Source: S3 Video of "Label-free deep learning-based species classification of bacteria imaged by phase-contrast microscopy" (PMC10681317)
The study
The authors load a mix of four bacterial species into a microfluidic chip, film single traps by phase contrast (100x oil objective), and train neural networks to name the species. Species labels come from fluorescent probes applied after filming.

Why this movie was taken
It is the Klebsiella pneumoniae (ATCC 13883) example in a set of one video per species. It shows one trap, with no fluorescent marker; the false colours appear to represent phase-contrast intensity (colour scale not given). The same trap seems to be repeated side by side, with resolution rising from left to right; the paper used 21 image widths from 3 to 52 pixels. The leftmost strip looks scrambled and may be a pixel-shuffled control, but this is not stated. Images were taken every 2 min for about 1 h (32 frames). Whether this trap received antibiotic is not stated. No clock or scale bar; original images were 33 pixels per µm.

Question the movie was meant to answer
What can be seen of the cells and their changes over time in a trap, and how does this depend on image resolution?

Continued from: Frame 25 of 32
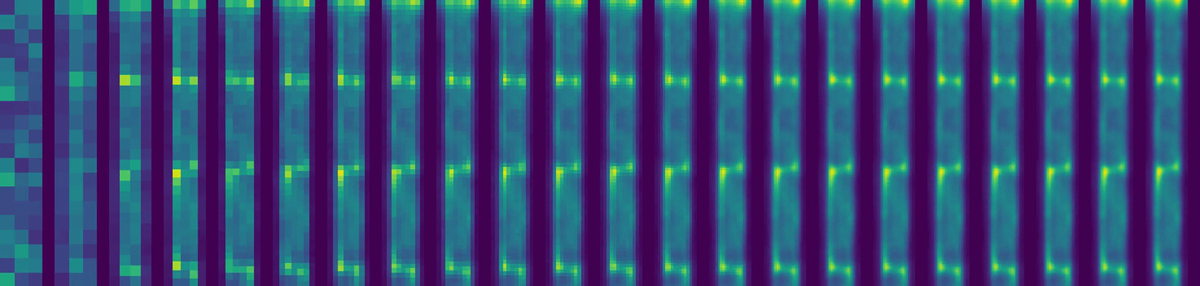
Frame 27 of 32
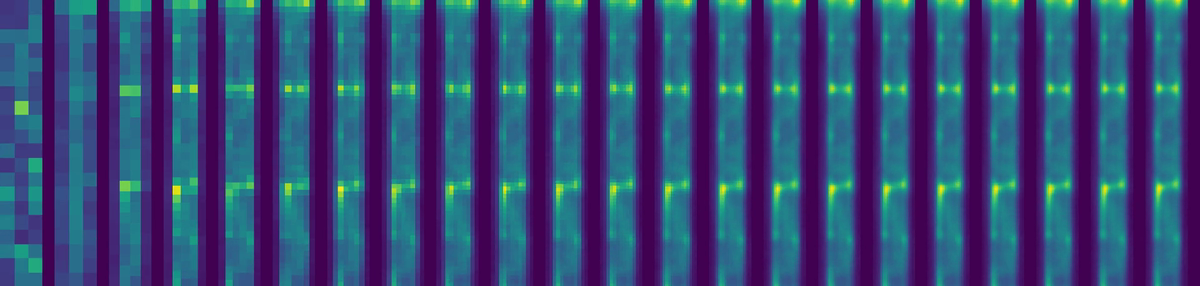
The cells are entering a second round of division. In the first cell's upper half, the faint paired spots on opposite flanks have strengthened, as at the start of the earlier furrows. A weaker pair marks the second cell's upper daughter near its middle. The first cell's lower half has so far gained only a one-sided spot, but it lies at mid-cell beside the dark patch. That supports the patch as a DNA-poor division zone, where FtsZ-guided wall synthesis is probably beginning to draw the envelope inward.

These sites appear about 24 minutes after the previous furrow began in the second cell, and about 28–34 minutes after it in the first. That brackets one growth doubling, so division is roughly keeping pace with elongation. Their near-synchrony fits sister and neighbouring cells still at similar cycle stages.

The first cell's older furrow, long uneven, now has bright corners on both flanks and a narrow centre, so its new poles are probably still rounding. Growth continues at about 10% in 4 minutes in its lower half, and has pushed the second cell's daughter junction out of view.

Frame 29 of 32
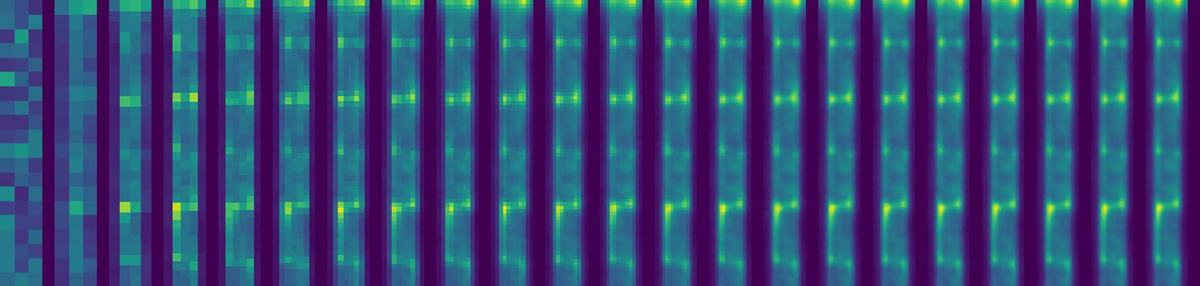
The second round of division is advancing in all three growing cells. In the first cell's upper half, the paired spots strengthened over two steps and a faint band now links them, so septal wall synthesis is probably drawing this furrow in first. The second cell's upper daughter follows with a clearer pair. The first cell's lower half has gained the partner its one-sided spot lacked, faint at first and then clearer. This confirms a furrow, close to the midpoint, though it still deepens unevenly.

That half lengthened by about 10% in 4 minutes, so elongation continues during constriction. A second dark patch has appeared midway along its lower future daughter and moved with the growing cell. It could be an early nucleoid gap, as seen earlier in the second cell's lower daughter, but no furrow marks it.

The first cell's older furrow has tilted slightly, one flank moving farther than the other. Its two halves may now be pivoting, as the second cell's daughters did, though separation remains unproven.

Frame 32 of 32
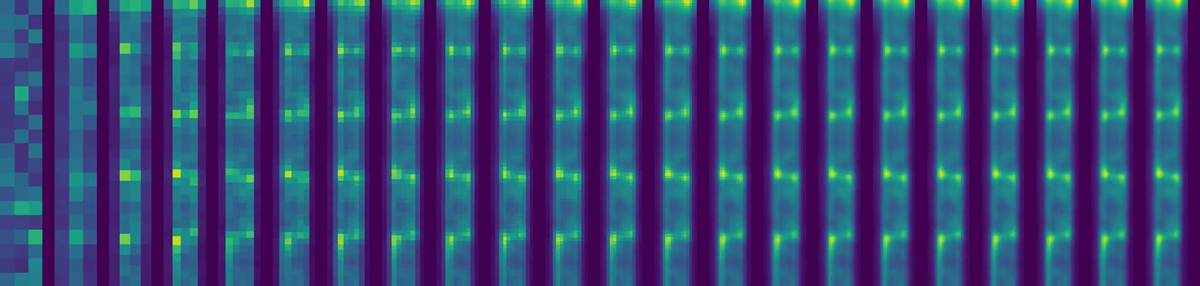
The second round of division is nearing completion. In the first cell's upper half, the furrow now has bright corners and a linking band. The lower half's furrow started later but is now the stronger of the two: its lagging flank strengthened step by step and a band joins both sides. Septal wall synthesis is probably finishing new poles at both sites. The second cell's upper daughter also deepened its furrow before growth pushed it out of view.

The first cell's lineage has thus gone from one unfurrowed cell to four compartments of similar length in about an hour, though separation of their cytoplasm remains unproven and the uppermost pole is not clearly seen. Its lower half lengthened by about 14% in 6 minutes, so elongation did not pause.

The dark patch in the lowest of the four has persisted, and its sister now shows a broader one near its middle, consistent with nucleoids already separating for the next round. The compartment above them shows a similar patch in the last two frames.

Copies only a few pixels wide still mark the main division sites, but not the patches or the shape of the poles.

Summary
Rod-shaped *Klebsiella pneumoniae* grew in single file, each cell lengthening and pushing those below it toward the trap's lower end. Sites visible in successive frames show length doubling in roughly 30–38 minutes, with no clear pause during division. For the first 16 minutes or so, the cells only elongated. Paired indentations then appeared near the middle of the upper three cells: very faintly at about 18–20 minutes in the first, at about 22 in the third and about 26 in the second. The second cell's furrow became junction-like by about 36 minutes, probably as FtsZ-guided septal wall synthesis built two new poles. Growth carried the third cell's furrow out of view. The daughters elongated, and junctions tilted, the uppermost reversing its slant between about 24 and 32 minutes, which suggests flexible pole contact. A second round of furrows began faintly at about 48–54 minutes and was well advanced at 62 minutes. By then the first cell's lineage formed four compartments of similar length, though its upper pole is not clearly seen. Whether the cytoplasm had separated remains unknown, and no lysis was visible.

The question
The movie answers it partly. Fine copies show elongation, furrow onset (frames 10–14 and 25–28), pole shape and faint internal texture. The coarsest ordered copies show junctions erratically, depending on the pixel grid: in frame 21, the next-coarsest ordered copy clearly marks only the middle of three sites. Copies a few pixels wider keep the main junctions in frames 21 and 32, enough to follow growth and division. They can still register a new furrow, often a frame or more later and less evenly, but lose its paired form, the internal texture and pole shape. The scrambled strip keeps no usable anatomy. With one trap of one species, the movie cannot show which features identify *Klebsiella*, or what resolution a classifier needs.

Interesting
1. Dark mid-cell patches preceded furrows, by roughly 16–20 minutes in the second cell and about 14 minutes in the first cell's lower half, which lacked one when it formed. They may be gaps between separating nucleoids, which in *E. coli* are less dense than the cytoplasm (PMC11205073). The link is not strict: a patch in the second cell's upper daughter faded shortly before its furrow. I am moderately sure of the order, less of the identity. Similar patches in undivided compartments late on could mark the next round. A DNA label and an FtsZ fusion, imaged with phase contrast, would test this.

2. Furrow onset recurred after about 24 minutes in the second cell's line and about 28–34 in the first's, bracketing one growth doubling, and relatives divided nearly together. This could reflect size control and shared cycle stage. Confidence is low to moderate with so few cells. Birth length, added length and division time across many traps would test it.

3. Junction strength did not track age, and some junctions pivoted. The uppermost, oldest junction dimmed at its centre and one corner as it tipped, so pole contact and crowding may shape junctions more than septum maturity. The tilting is clear, its cause uncertain. A membrane dye, photobleaching of cytoplasmic GFP, wider traps and a capsule-deficient mutant would separate septum closure, confinement and surface effects.

